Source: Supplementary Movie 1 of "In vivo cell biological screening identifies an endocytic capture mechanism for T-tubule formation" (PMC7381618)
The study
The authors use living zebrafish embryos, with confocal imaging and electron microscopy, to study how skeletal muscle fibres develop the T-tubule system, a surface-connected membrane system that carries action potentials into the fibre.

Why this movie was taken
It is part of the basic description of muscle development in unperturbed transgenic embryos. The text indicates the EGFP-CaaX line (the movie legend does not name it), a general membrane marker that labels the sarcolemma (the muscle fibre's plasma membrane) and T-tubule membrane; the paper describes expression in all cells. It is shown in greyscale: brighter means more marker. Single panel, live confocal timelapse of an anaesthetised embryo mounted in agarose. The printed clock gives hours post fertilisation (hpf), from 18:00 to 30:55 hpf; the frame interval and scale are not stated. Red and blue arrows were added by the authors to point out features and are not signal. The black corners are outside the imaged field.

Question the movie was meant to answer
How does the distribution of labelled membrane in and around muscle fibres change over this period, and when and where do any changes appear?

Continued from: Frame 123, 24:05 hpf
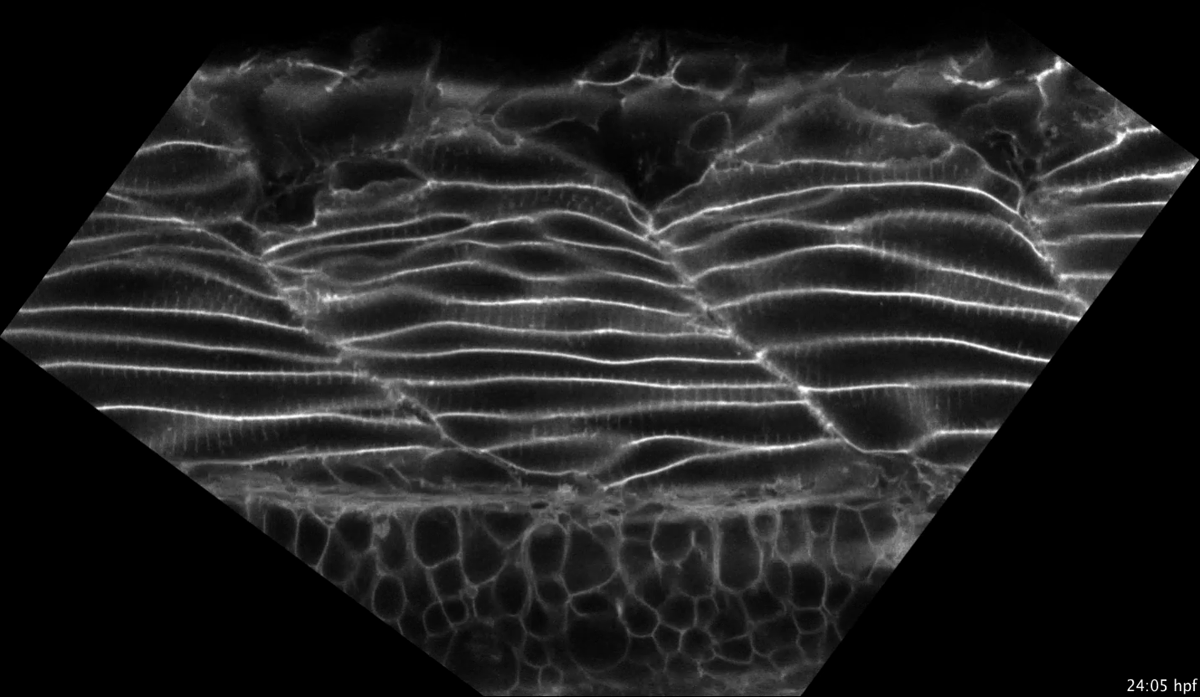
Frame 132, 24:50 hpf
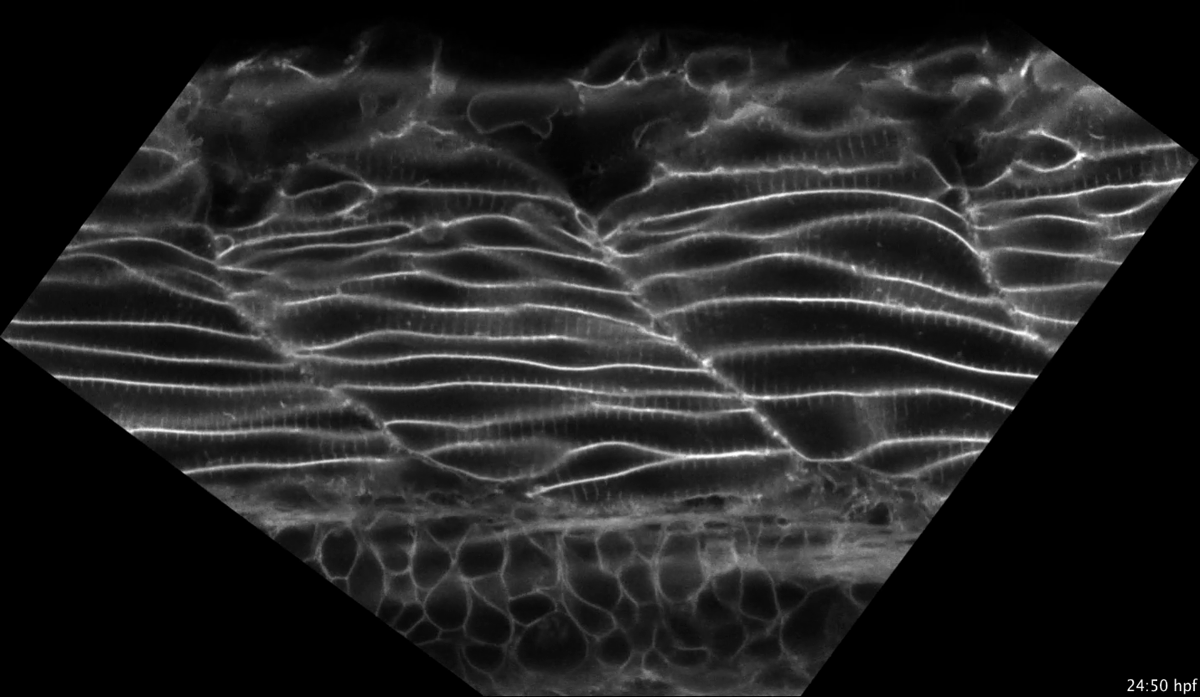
The superficial muscle, probably slow fibres, now shows a transverse system in one more cell layer. In the posterior somite, the large outer cell held only faint, partial ticks of EGFP-CaaX at 24:05. Between about 24:25 and 24:50 it shows a row of evenly spaced lines that cross much of its visible width. Its irregular outline changes over the same period, so a new optical plane probably reveals some of these tubules, but their regularity identifies it as a striated fibre. The fibre just beneath keeps its comb throughout, as anchored tubules should.

Deeper, probably fast fibres retain their combs, with regular ticks on both borders of some innermost fibres. The widest interiors are still dark, so inward growth there appears slow. Short rods and spots near 24:35 are gone by 24:45, again behaving like endocytic carriers or structures leaving focus.

Along the probable neural tube's outer edge, lengthwise strands become more extensive, possibly axon tracts entering the plane.

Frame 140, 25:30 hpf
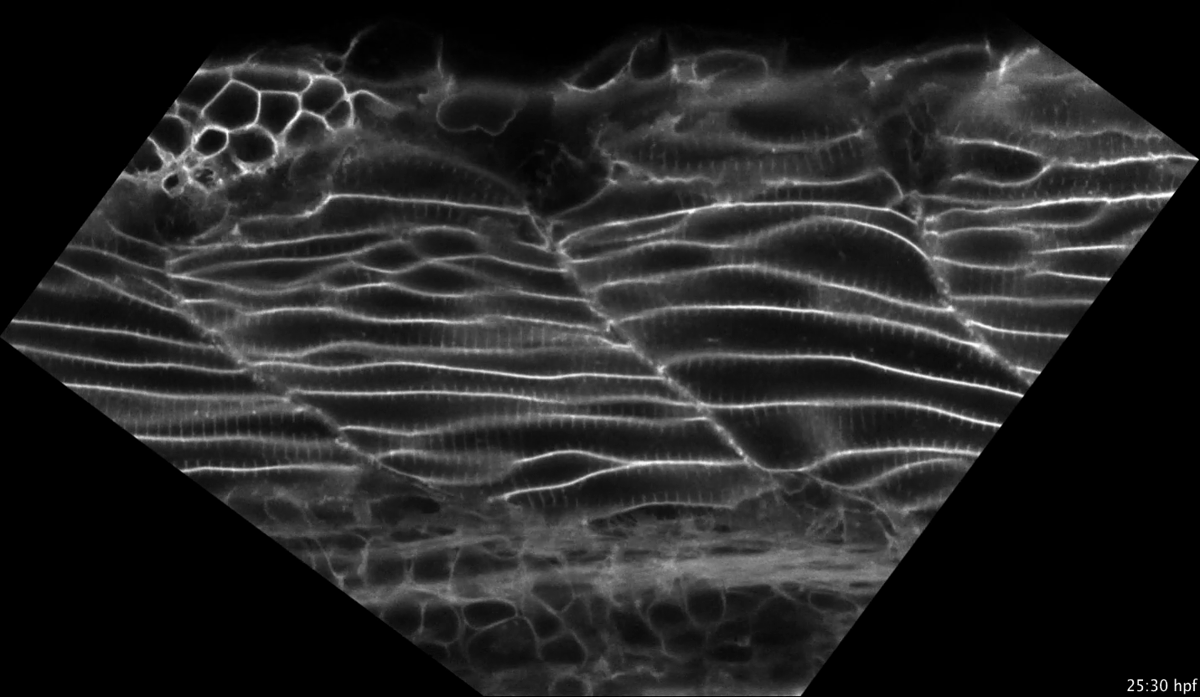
A compact group of cells moves into the space between skin and muscle, most likely the posterior lateral line primordium, which is known to migrate tailward between skin and somites (PMC7688310). Its tightly packed, strongly EGFP-CaaX-labelled cells first appear about 25:00–25:05. By 25:30 the group is larger and its front has advanced, against the direction in which the somites slide, so muscle movement is not carrying it. Small cells gathered at one point could be a rosette, the precursor of a sense organ, though a focus change may reveal part of the group.

The muscle mainly maintains its tubules. The outermost cell of the posterior somite, probably slow muscle, shows its row along a longer stretch from 25:05. Deeper fibres keep their combs, while the widest cores stay dark. Long lines in one deep fibre are clearest at 25:05 and then fade, suggesting a grazing section rather than lasting inward growth.

Lengthwise strands beside the neural epithelium broaden as its cell outlines dim, consistent with axon tracts coming into the plane.

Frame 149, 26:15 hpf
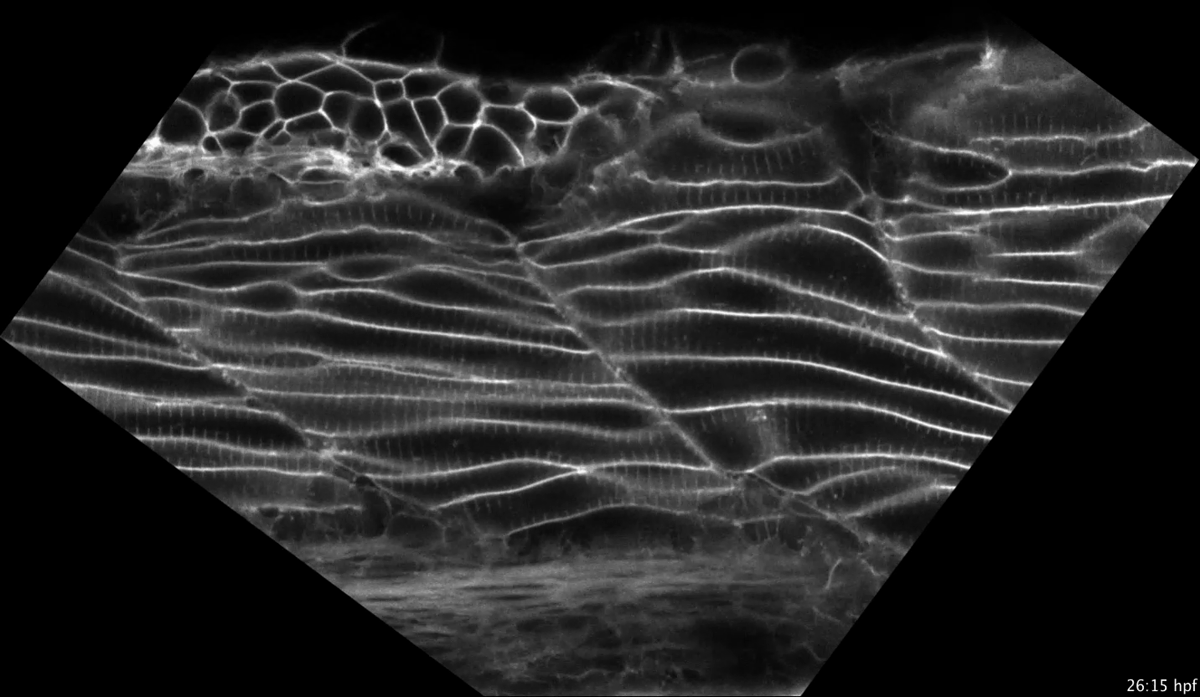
The probable posterior lateral line primordium is migrating steadily over the muscle. Its front advances by well over half a somite length between 25:30 and 26:15, with thin protrusions reaching ahead, while the somites slide the opposite way. The cells keep tight contacts as they come into view, so this is collective migration, which strengthens the earlier identification. Lengthwise strands spread along the group's muscle-facing side, clearest at 26:15. They may be lateral line axons, known to accompany the primordium (PMC6718271), or basal cell processes.

Beneath it, the middle somite's outermost fibre, probably slow muscle, shows an evenly spaced EGFP-CaaX row from 25:55. Its outline changes too, so the plane probably reveals existing tubules. Deeper fibres keep their combs, with some lines crossing narrower fibres, but the widest cores remain dark.

Neural cell outlines largely give way to strands by 25:45, too fast for differentiation, so a changing plane that now meets axon tracts is the better explanation.

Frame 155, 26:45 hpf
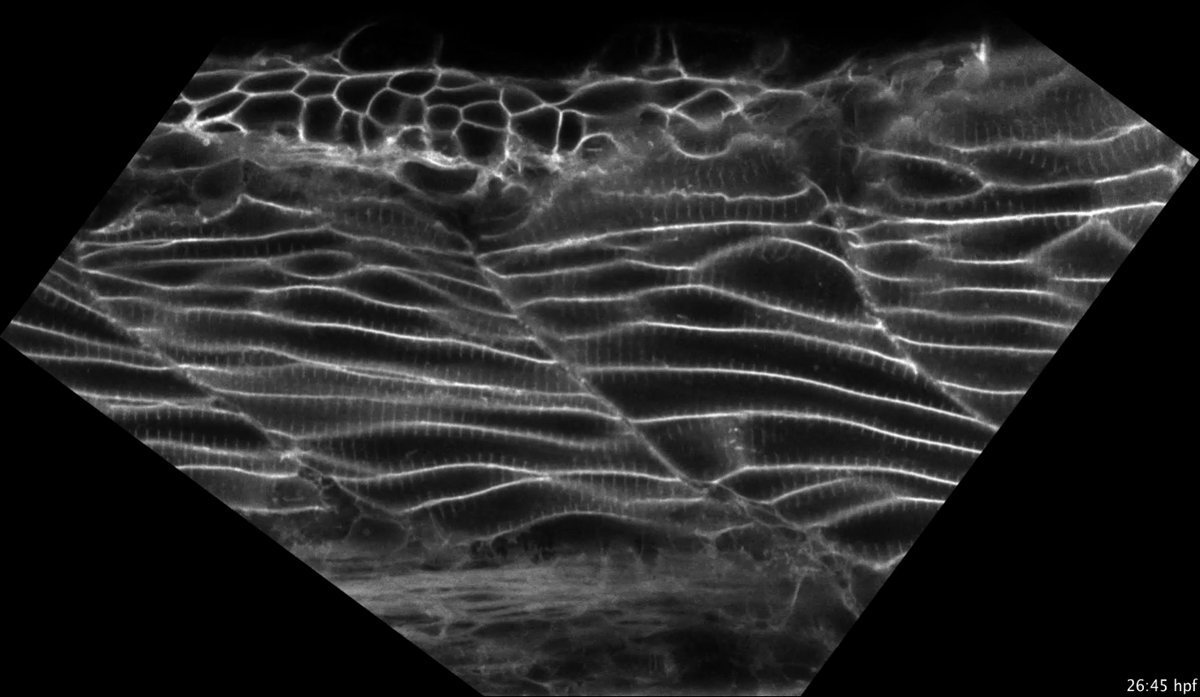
The probable posterior lateral line primordium keeps migrating as a cohesive group, its front advancing by roughly a third to half a somite length while the muscle slides the other way. Flatter, elongated cells lead and larger, close-packed ones follow without visible gaps, so cell–cell adhesion probably keeps the group together as leaders pull. The strand bundle on its muscle-facing side advances with it, which favours accompanying lateral line axons over basal cell processes, though the bundle's outline keeps changing. One cell is rounded at 26:25 and no longer recognisable ten minutes later; division or a focus change could explain this.

The muscle mainly maintains its tubules. Deeper, probably fast fibres keep their evenly spaced EGFP-CaaX combs, and the widest cores remain dark. A superficial fibre's row beneath the primordium fades by 26:45 as its border breaks up, so a shifting plane is likelier than tubule loss. Bright spots near one fibre's end dim and reappear, unlike the stable rows, consistent with mobile endocytic compartments or focus changes.

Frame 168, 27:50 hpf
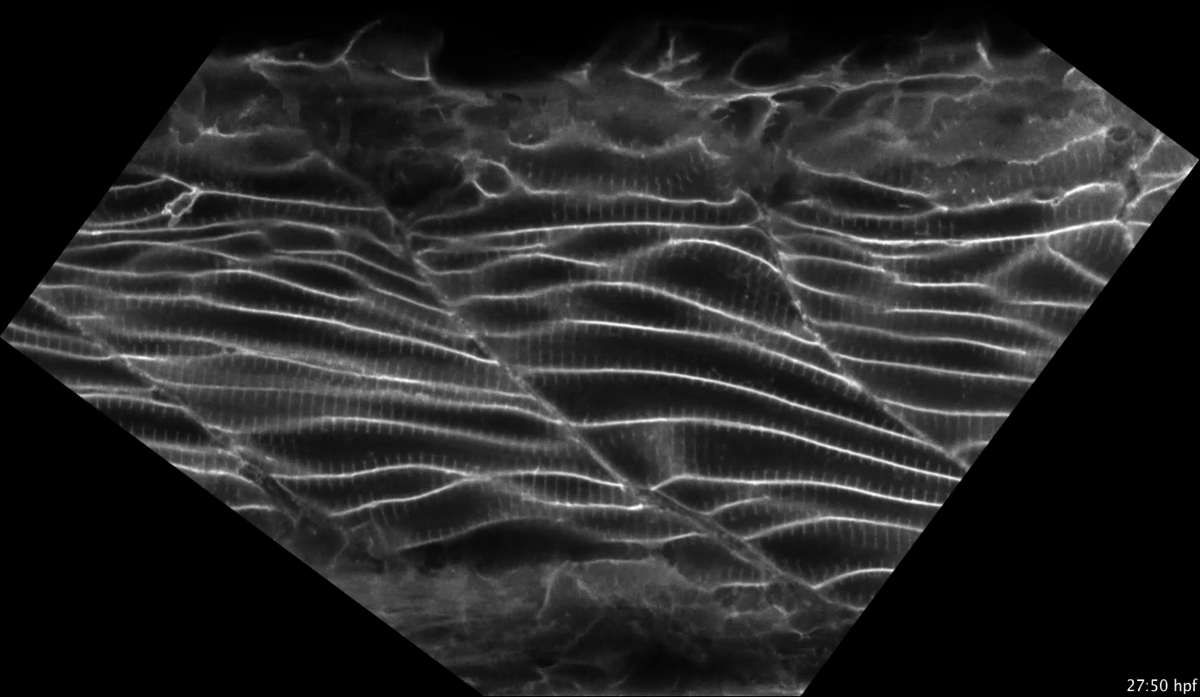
The probable posterior lateral line primordium finishes crossing this stretch of muscle. Its rear enters view by about 27:15 and advances with the group; by 27:40 only a few flattened or elongated cells remain, and by 27:50 the compact group is no longer visible. Passage explains the advancing rear, but the rapid final loss probably also involves a plane change. No compact cluster stays behind here, so I cannot identify a deposited sense organ. The strand bundle moves with the cells and leaves no visible trail, which weakens my preference for axons, whose shafts should remain behind; basal processes are again plausible, unless the axons left focus.

The muscle maintains its tubules. The middle somite's superficial fibre again shows an evenly spaced EGFP-CaaX row, supporting a focal cause for its earlier fading. Deeper combs persist, with lines crossing some narrower fibres, while the widest cores stay dark.

Small ring-like membrane outlines appear around 27:30–27:50 at superficial fibre borders. They could be migrating cells, protrusions or sarcolemmal folds, and lack the tubules' regular spacing.

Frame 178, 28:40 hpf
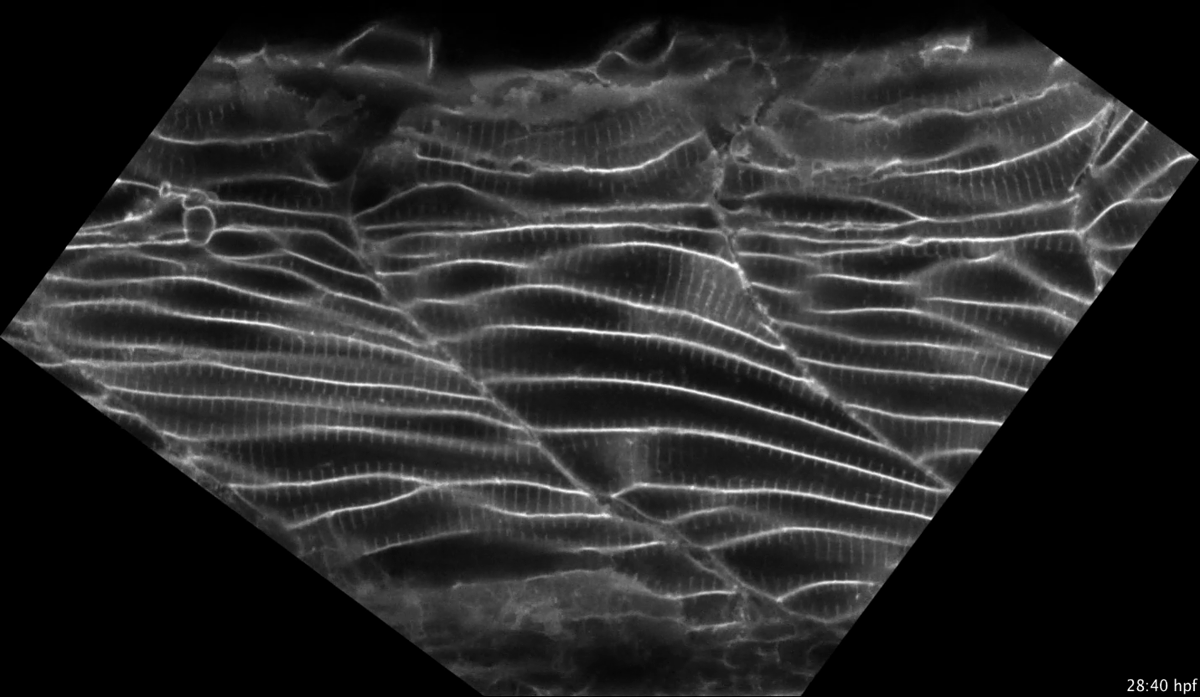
A deeper fibre of the middle somite, probably fast muscle, now shows transverse membrane across its full visible width at one tapered end. Faint EGFP-CaaX lines already cross the dark cytoplasm beside the somite boundary at 27:50–28:00. They become more conspicuous from 28:15, and by 28:40 they form an evenly spaced ladder. Ticks growing inward and joining across the fibre could produce this. Diffuse signal in the same patch rises only after the lines are visible, from about 28:15 to 28:40, while the neighbouring core stays dark. A section increasingly grazing the sarcolemma could explain that haze, but grazing alone does not account for the earlier lines. Other wide fibres keep peripheral combs, so penetration remains uneven.

Superficial fibres, probably slow muscle, reveal longer rows in the middle and neighbouring somites, but their changing outlines again suggest a shifting plane. A small hooked structure in a deep fibre at 28:25 is gone by 28:30, more like an endocytic tubule or carrier than an anchored tubule, unless it left focus.

A rounded outline beside a boundary reshapes from 28:15, and another persists between fibres from 28:25. This favours small cells or protrusions over sarcolemmal folds, though their identity remains unknown.

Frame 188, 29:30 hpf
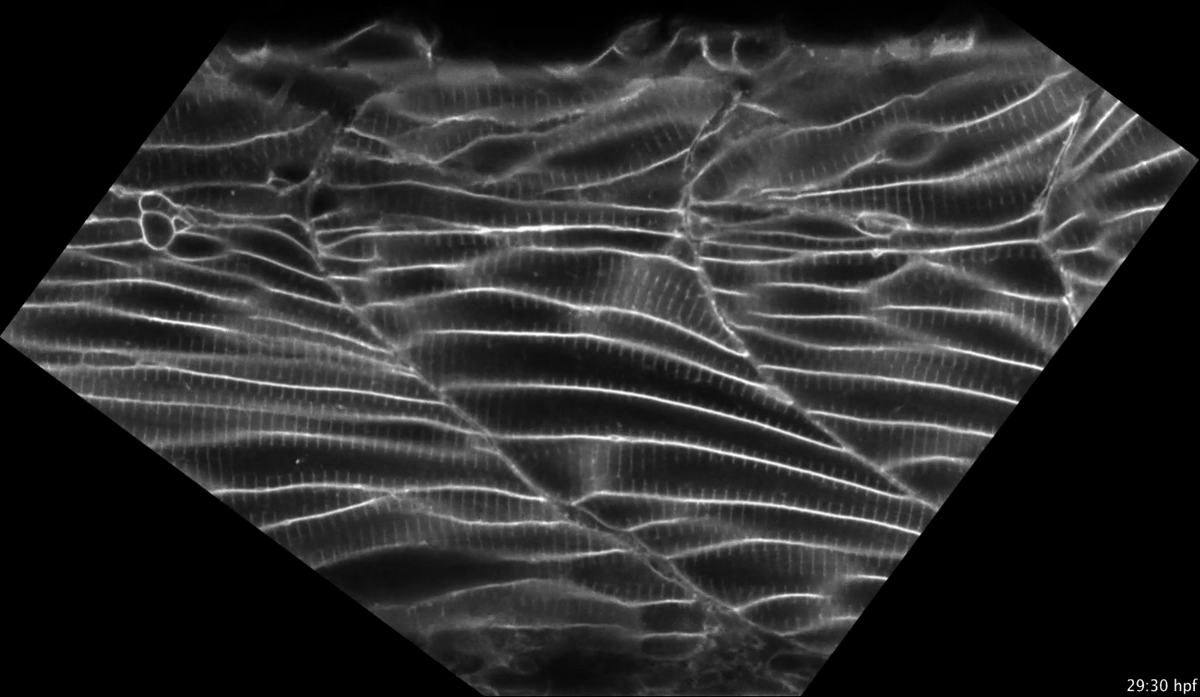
The fibres are holding and consolidating their transverse membranes. In the middle somite's deeper, probably fast fibre, the EGFP-CaaX ladder persists at the tapered end for the full 50 minutes and moves with the sliding somite, as tubules anchored at sarcomeric intervals should. Its lines remain beaded, so complete tubule fusion is not settled, and some diffuse signal stays with them, as a section partly grazing the sarcolemma would give. A second deep fibre, hazy beside the opposite boundary at 28:40, resolves into a few transverse lines by 29:15–29:30. Bright spots there at 29:15–29:20 fade by 29:30 while the lines remain, again separating mobile compartments from stable tubules. Peripheral combs look crisper, but the widest cores stay dark.

Superficial fibres, probably slow muscle, exchange rough borders for smoother ones with clear rows, more likely a plane change than remodelling.

The rounded outlines in the anterior somite become a small cluster, and a compact ring appears between fibres in the posterior somite by 29:30. Both may be cells squeezing between fibres, though their identity remains unknown.

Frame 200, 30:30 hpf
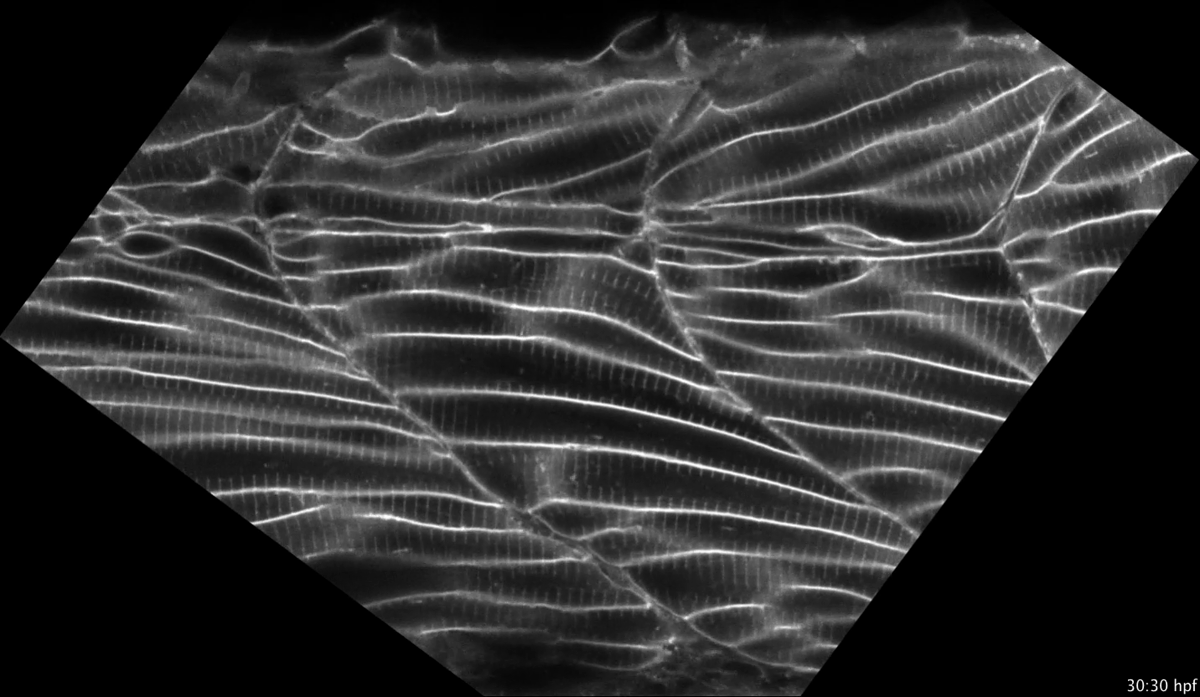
The muscle is mainly maintaining and lengthening its transverse membranes. The middle somite's deeper ladder of EGFP-CaaX keeps its regular spacing as the somite slides, but its lines are still beaded, so full fusion remains unproven. At the far tapered end of another fibre in that somite, lines bridging both borders become clearer by 30:30. Inward growth meeting across a thin fibre could explain this. The widest fibres still have peripheral combs and dark cores. In the study's companion movie with labelled actin, similar fibres at this age have myofibrils around a core poor in both actin and EGFP-CaaX, so tubules probably extend only where there are myofibrils to hold them. Bright spots reappear among the stable lines near the opposite boundary, consistent with mobile endocytic compartments.

Between fibres, the ring in the posterior somite narrows to a spindle and the anterior cluster's rounded outlines flatten, supporting deformable cells squeezed there, though focus may contribute.

These cells lie near the apex of chevron-shaped boundaries, with fibres diverging on either side, probably the horizontal myoseptum, the known path of the lateral line primordium (PMC7688310). So "outer" and "deep" may partly mean different dorsoventral levels, making the slow and fast labels less secure.

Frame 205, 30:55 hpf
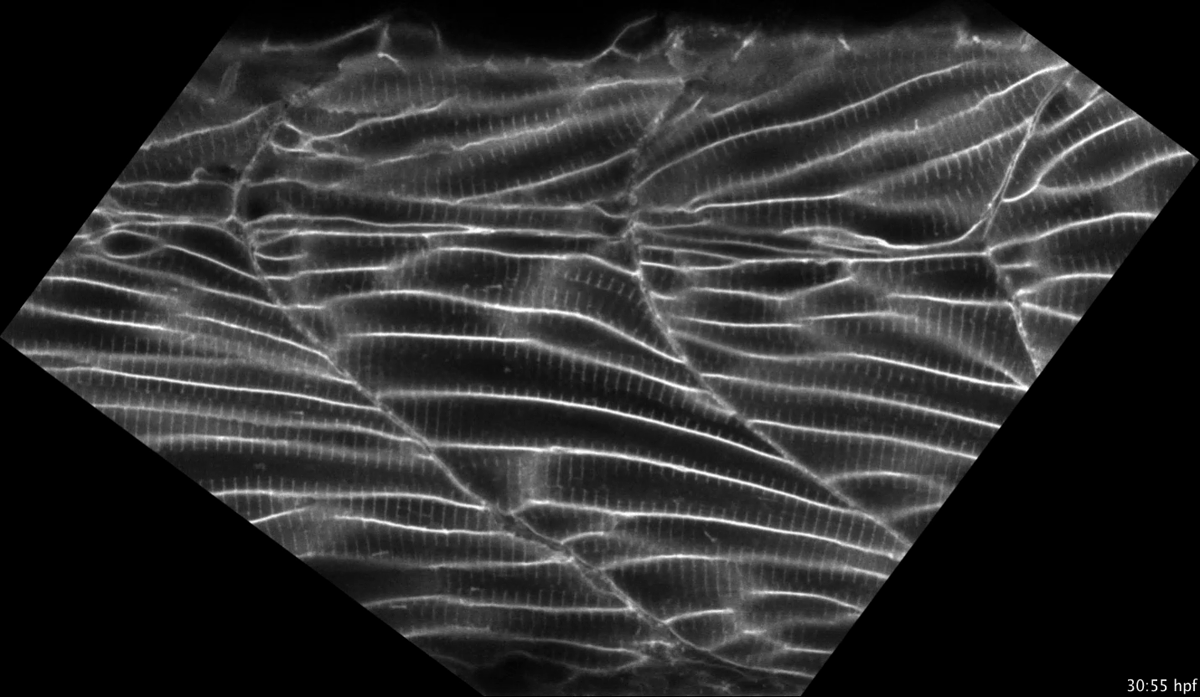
The fibres end the movie holding a regular but incomplete transverse system. Over these 25 minutes the evenly spaced EGFP-CaaX combs and the ladder at the tapered fibre end keep their spacing as the somites slide, so the tubules are anchored to the fibre, presumably at sarcomeric positions. Lines still bridge the thin fibre ends, while the widest fibres keep dark cores; inward growth is too slow to detect over this interval.

Internal membrane away from the rows stays mobile. In one fibre a short rod lies lengthwise at 30:40, a bright spot sits near that site at 30:45, and an oblique rod is there by 30:50 and 30:55. One endocytic tubule turning would explain this, as would successive carriers.

The spindle between fibres in the posterior somite flattens slightly, consistent with a deformable cell.

Overall, mostly smooth sarcolemma with a few unordered tubules at 18 hpf gained periodic inpocketings by about 20:00 in both an outer and an inner fibre, with the clearest early row at 20:35–20:50. These spread between fibres and lengthened unevenly, though focal changes blur exact timing.

